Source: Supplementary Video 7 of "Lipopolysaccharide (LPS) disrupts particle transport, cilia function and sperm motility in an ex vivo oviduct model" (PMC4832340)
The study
The authors keep pieces of cow ampulla (the middle part of the oviduct, from slaughterhouse tracts in diestrus) alive ex vivo, with or without LPS, a bacterial endotoxin, and examine bound sperm motility, particle transport, cilia beating and gene expression.

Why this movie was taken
It is a representative film of ciliated cells of the ampulla epithelium, one of a pair (Videos 7 and 8) without and with LPS. The supplement describes the pair as "Video 5" (control) and "Video 6" (LPS), apparently a numbering slip, so this is most likely the control in HEPES buffer; whether before or after the 2 h incubation is not stated. The ampulla was opened lengthwise, pinned flat and kept at 37 °C. Single-panel greyscale transmitted-light view, no stain or marker, 40x water immersion objective. The methods give 100 frames per second for 10 s at 640 × 480 pixels; this file is smaller and has 150 frames, so it is probably cropped and shortened, and its frame interval is not confirmed. No clock or scale bar.

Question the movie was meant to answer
How do the cilia of the ampulla epithelium move, where in the field, and how often do they beat?

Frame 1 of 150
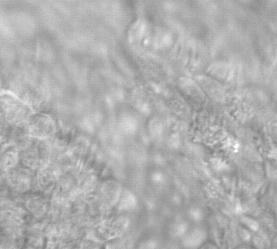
The mucosa of the cow ampulla is thrown into folds lined by two main cell types: multiciliated cells, each with a tuft of motile cilia, and secretory cells, whose smooth apices can bulge into the lumen and whose products condition the fluid. In each cilium, axonemal dynein uses ATP to slide microtubule doublets, and the axoneme turns that sliding into bending. Neighbouring cilia tend to beat slightly out of phase, and in the oviduct this coordinated beating helps move fluid and the cumulus-oocyte complex toward the uterus. The experiment asks where cilia beat, how, and how often, probably here as the LPS-free baseline.

At this moment the epithelium looks structurally intact. Rounded cell apices pack together on one fold, and along its edge facing the gap fine parallel striations project, most likely cilia seen from the side. Across the gap, a dense, finely textured patch is probably a ciliary tuft viewed nearer end-on, beside smoother elongated cells that may be secretory. The blurred round bodies between the folds lie outside the focal plane and could be deeper apices, secretory protrusions or shed cells. A single frame cannot show whether any cilia are beating; that needs the following frames.

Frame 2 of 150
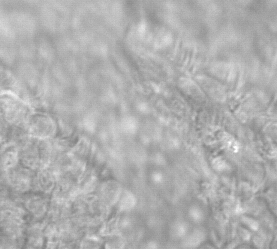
The multiciliated cells are moving their cilia while their cell bodies stay put. On the fold edge facing the gap, the short parallel striations have given way to a differently angled, curved fringe, yet the rounded apices beside it keep their outlines. A comparable set of fine parallel cilia now stands out on the fold across the gap, beyond its smooth elongated cells. Such local change without tissue displacement points to active bending, presumably driven by dynein, and supports reading the striations as cilia. If frames are 10 ms apart, a cilium beating at 10–20 Hz would cover only a tenth to a fifth of a cycle, so two frames give neither frequency nor stroke direction.

The dense patch changes texture around a bright spot that stays fixed, fitting moving cilia beside something stationary. In the gap, several blurred bodies hold position, suggesting attachment, while others fade or change outline; those may be loose material carried by flow, or cilia passing across them.

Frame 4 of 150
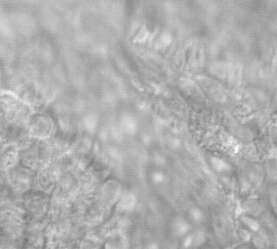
Several multiciliated cells are bending their cilia at once, and each tuft changes on its own schedule. On the fold edge facing the gap, the curved fringe gives way to shorter striations pointing into the lumen, then loses its clear outline, as if the cilia swept through or out of the focal plane. On the fold across the gap, the slanted parallel cilia blur and reappear as upright, looped profiles, while striations emerge across the bright apices at that fold's tip. These differing phases would fit local coordination without field-wide synchrony, but they show neither a metachronal wave nor a completed beat.

The smooth elongated cells and the rounded bulge beside the ciliated edge stay put, supporting a non-ciliated, probably secretory identity. Most blurred bodies in the gap also hold position despite the beating around them, so they are more likely attached or deeper apices than drifting material; net fluid flow is not demonstrated.

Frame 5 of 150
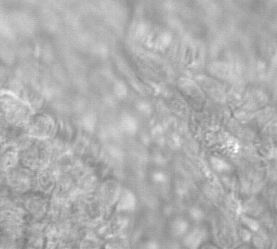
The beating cilia seem to sweep over neighbouring cells as well as their own. On the fold across the gap, the granular texture of the dense tuft retreats from its upper part while the bright spot stays fixed, and the lower border of an adjacent smooth elongated cell becomes clearer. Ciliary shafts or tips probably lay across that area and have since bent away or left the focal plane. Such overlap would let ciliated cells stir the fluid above secretory neighbours, though no flow is visible here.

On the opposite fold edge, fine parallel cilia reappear beside the round apex, while further along the arched profile breaks up into a less distinct dark fringe. The striations at the other fold's tip fade at the same time, again indicating different phases. The rounded bulge brightens without moving, and several blurred bodies brighten or fade in place, more likely through cilia passing in the light path than through drift. No complete beat can yet be identified.

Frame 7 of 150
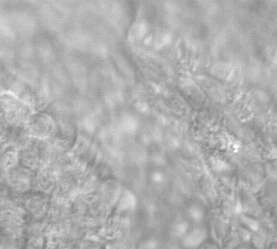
Multiciliated cells swing their cilia through strongly different angles within two frames. Beyond the smooth elongated cells on the fold across the gap, one tuft goes from oblique, fine parallel shafts to a cluster of bright dots, as if its cilia had turned from lying side-on to pointing along the line of sight. The same cilia giving both patterns strengthens the reading of the granular patches as tufts seen nearer end-on.

Along that fold's gap-facing border, granular texture shifts step by step away from the dense tuft, past a smooth cell that stays put. Cilia sweeping that way, or neighbouring cells reaching the same phase in turn, could both produce this; one short passage cannot establish a metachronal wave.

On the opposite fold, the parallel cilia beside the round apex bend into a dark, curved profile, while a short fringe sharpens on the apex's other side. The main blurred bodies stay in place, so net flow remains undemonstrated.

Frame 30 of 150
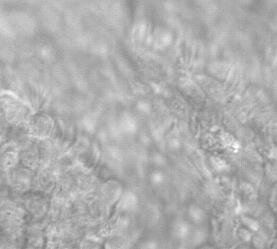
The multiciliated cells keep beating across both folds, with no sign of stopping or of a change in the tissue. A tuft on the gap-facing border of the fold across the gap gives the first apparent repeat: its granular texture yields to a smooth border and fine streaks, then returns about five to six frames later. At 10 ms per frame that would be roughly 17–20 Hz, but the interval is unconfirmed and a few coarsely sampled repeats cannot fix the frequency.

On the opposite fold, the bulge dims beside a dark slit, brightens for about three frames and dims again without leaving its place. This recurrence supports cilia passing across a stationary, probably secretory apex. Tufts there still show different angles, so coordination remains local at most.

The main blurred bodies hold position through several probable beats, strengthening the case for attachment or deeper apices. Vigorous beating is visible; net transport is not.

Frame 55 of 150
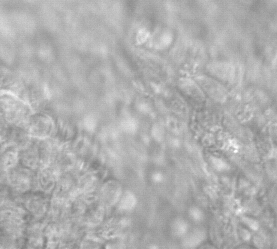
The multiciliated cells sustain their beat, so their axonemes still have enough ATP to cycle dynein, and the epithelium shows no visible shedding or tissue displacement. At the far end of the fold across the gap, one tuft goes from clustered bright dots to streaks, then to a blurred, looped profile, and back to dots about six frames later. On the opposite fold, bright striations give way to longer shafts and a dark fringe, then return after a similar, slightly shorter interval. If frames are 10 ms apart, six frames means roughly 17 Hz. The earlier repeat of five to six frames falls in the same range.

Similar periods in separate tufts suggest similar beat rates, but not shared phase or a metachronal wave. The smooth bulge again brightens and dims in place, and the main blurred bodies remain where they were, consistent with anchorage. They are therefore poor flow tracers, and vigorous beating here does not measure transport.

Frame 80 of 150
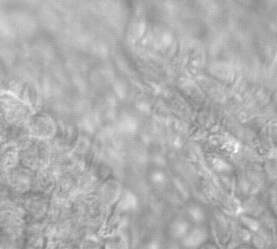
The multiciliated cells still beat on both folds after many further cycles, and the epithelium shows no lasting change: the smooth bulge, the rounded apices and the main blurred bodies keep their places. This fits sustained ATP supply and intact attachment over this short recording.

The gap itself now seems to hold moving cilia. A pale, elongated profile near the fixed bright body bends, vanishes, and returns as a straighter rod about five frames later, while a bright spot nearer the opposite fold recurs every six to seven frames. Such returns fit out-of-focus tufts, probably on deeper cells or overhanging the gap, better than drifting debris. If frames are 10 ms apart they mean about 19–20 Hz and 16 Hz, so neighbouring tufts probably run at different rates and cannot stay in one fixed phase relation.

At the far end of the fold across the gap, two neighbouring tufts briefly show parallel shafts together, then both lose them. That hints at local coordination, but one coincidence does not establish a wave, and flow remains unmeasured.

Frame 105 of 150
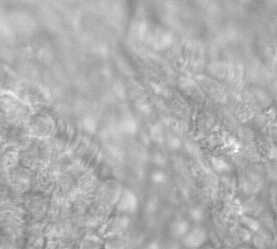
The multiciliated cells beat on without slowing visibly, and the tissue is in the same state: rounded apices, the smooth bulge and the main blurred bodies in the gap hold their places, so the beating neither tears cells away nor shifts the folds.

The beat rates clearly differ between tufts. In the gap, a pale upright ciliary profile curls into a loop and repeats the same two steps five frames later, about 20 Hz if frames are 10 ms apart, whereas the dense tuft still takes about six. The tuft beyond the smooth elongated cells, which swings between parallel shafts and bright dots, repeats fastest, about twice in seven frames, or 28–29 Hz. A cilium crosses some positions twice per cycle, once in each stroke, so this shortest period could overstate that cell's rate.

On the opposite fold edge, dark fringes open into parallel shafts across a stretch probably spanning neighbouring tufts. Their shared angle strengthens the case for local coordination, but shows neither a travelling wave nor net flow.

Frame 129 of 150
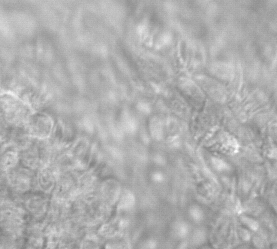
The multiciliated cells keep up their beat without visible slowing, and the epithelium is in the same state after many more cycles: rounded apices, the secretory-looking bulge and the main blurred bodies keep their places. In the gap, a pale looped ciliary profile dissolves and re-forms five frames later, the same interval as before and about 20 Hz if frames are 10 ms apart. One such count cannot exclude a small change in rate.

Further along the facing fold, fine shafts fan out around a bright spot that stays fixed, give way to granular texture and then curved streaks, and fan out again after a similar interval. They probably belong to one or more tufts bending around a stationary apex. That fold's gap-facing border turns from granular to long oblique streaks as the fan is lost, while tufts on the opposite fold follow their own schedules. Coordination still looks local, and the anchored bodies reveal no net flow.

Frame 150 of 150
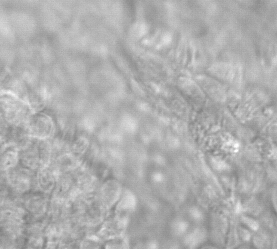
The multiciliated cells are still beating as the recording ends, but the dense tuft has changed how it moves. Since about frame 125 its cilia sweep the same border with a weaker and differently arranged pattern, roughly a quarter less rhythmic contrast than before. Granular texture still spreads, retreats and fills in again about six frames later, about 16–17 Hz if frames are 10 ms apart, so the beat rate holds. Nearby stationary cells stay equally sharp and other tufts keep their strength, which argues against tissue drift or defocus; the cilia may be bending less, tilting their beat plane or slipping out of step. The pale ciliary loop in the gap still returns after about five frames.

Along the facing fold, bright dots appear beside the dense tuft, spread past the smooth elongated cell and end as granular texture around the fixed bright spot, while smooth streaks return behind them. This repeats the order seen early on. It strengthens the case for a consistent local sequence, either neighbouring cells beating in turn or long cilia sweeping across, but still does not prove a metachronal wave.

The main blurred bodies and the rounded bulge never left their places, so the movie shows sustained beating without measuring flow; any LPS effect needs the paired film.

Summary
Multiciliated cells on both folds of this cow ampulla beat throughout all 150 frames, about 1.5 s if frames are 10 ms apart. Known ciliary mechanics explains the motion: dynein uses ATP to slide microtubule doublets, and the axoneme turns sliding into bending. Tufts alternate between parallel shafts, dark curved fringes and end-on granular texture, while the cell bodies, the smooth bulge (probably secretory) and the main blurred bodies stay in place (frames 1, 5, 30, 105, 150).

Each tuft keeps its own rate. The dense tuft holds a steady rhythm of about 6.1 frames per beat, some 14 cycles between frames 3 and 88, and stays regular until about frame 125. Then its rhythmic contrast falls by about a quarter and its pattern rearranges, while the rate stays near 6.3 frames. Other tufts do not weaken with it. Coordination is local. Sustained beating implies adequate ATP; net fluid flow was not measured.

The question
Largely answered in frames, only conditionally in hertz. Cilia bend back and forth repeatedly, and cells keep their own phases (frames 2–7). Beating occurs on the fold edge facing the gap, across the facing fold from its far end to the dense tuft and the second fixed bright spot, and in out-of-focus tufts within the gap (frames 30–150). The smooth elongated cells and the bulge show no cilia of their own, though neighbouring cilia modulate their brightness.

Across the field the commonest beat takes about 5.8 frames, and most places lie between five and just over six, or about 16–20 Hz at 10 ms per frame. The bulge's brightness cycles at about 6.5 frames, gap tufts beat at about 5 to 6.5, and one tuft beyond the smooth elongated cells repeats every 3.5 frames. At 10 ms per frame the common values fit the under-25 Hz reported earlier for mammalian oviducts (PMC4538602), which supports but does not prove that interval. Power and recovery strokes are not resolved.

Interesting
First, the paired Video 8, probably the LPS member, repeats faster: most of its field beats at about 0.29 cycles per frame against 0.17 here. If both films share a frame rate, that is about 1.7 times faster, in line with the published statement that added LPS raised beat frequency in bovine oviduct (PMC6659645). The difference between these films is clear; attributing it to LPS from one field each is not safe. Several animals and known frame intervals would test it.

Second, the dense tuft weakens late without changing rate. Stationary cells around it stay equally sharp, so defocus is unlikely. Its cilia could be bending less, tilting their beat plane or losing step with one another. I am confident the pattern changes, but not of its cause. Longer recordings of single tufts from two angles would separate these.

Third, the dense tuft's dark bands slant in one direction, from the smooth elongated cell across the tuft, from start to finish. Texture along the adjoining border also peaks later with distance from the tuft, by up to about a frame. This could be a directional sweep or a short metachronal wave. Confidence is high for an ordered sequence and low for a wave; because tufts differ in rate, no single wave can stay locked across the whole field. Phase maps with tracer beads could tell.

Fourth, cilia appear to sweep over non-ciliated apices, whose brightness changes in place. They might spread secretions or stir fluid there. Overlap is fairly likely; the function is a guess. Labelling cilia and secretory cells, then tracking beads near their apices, would test it.

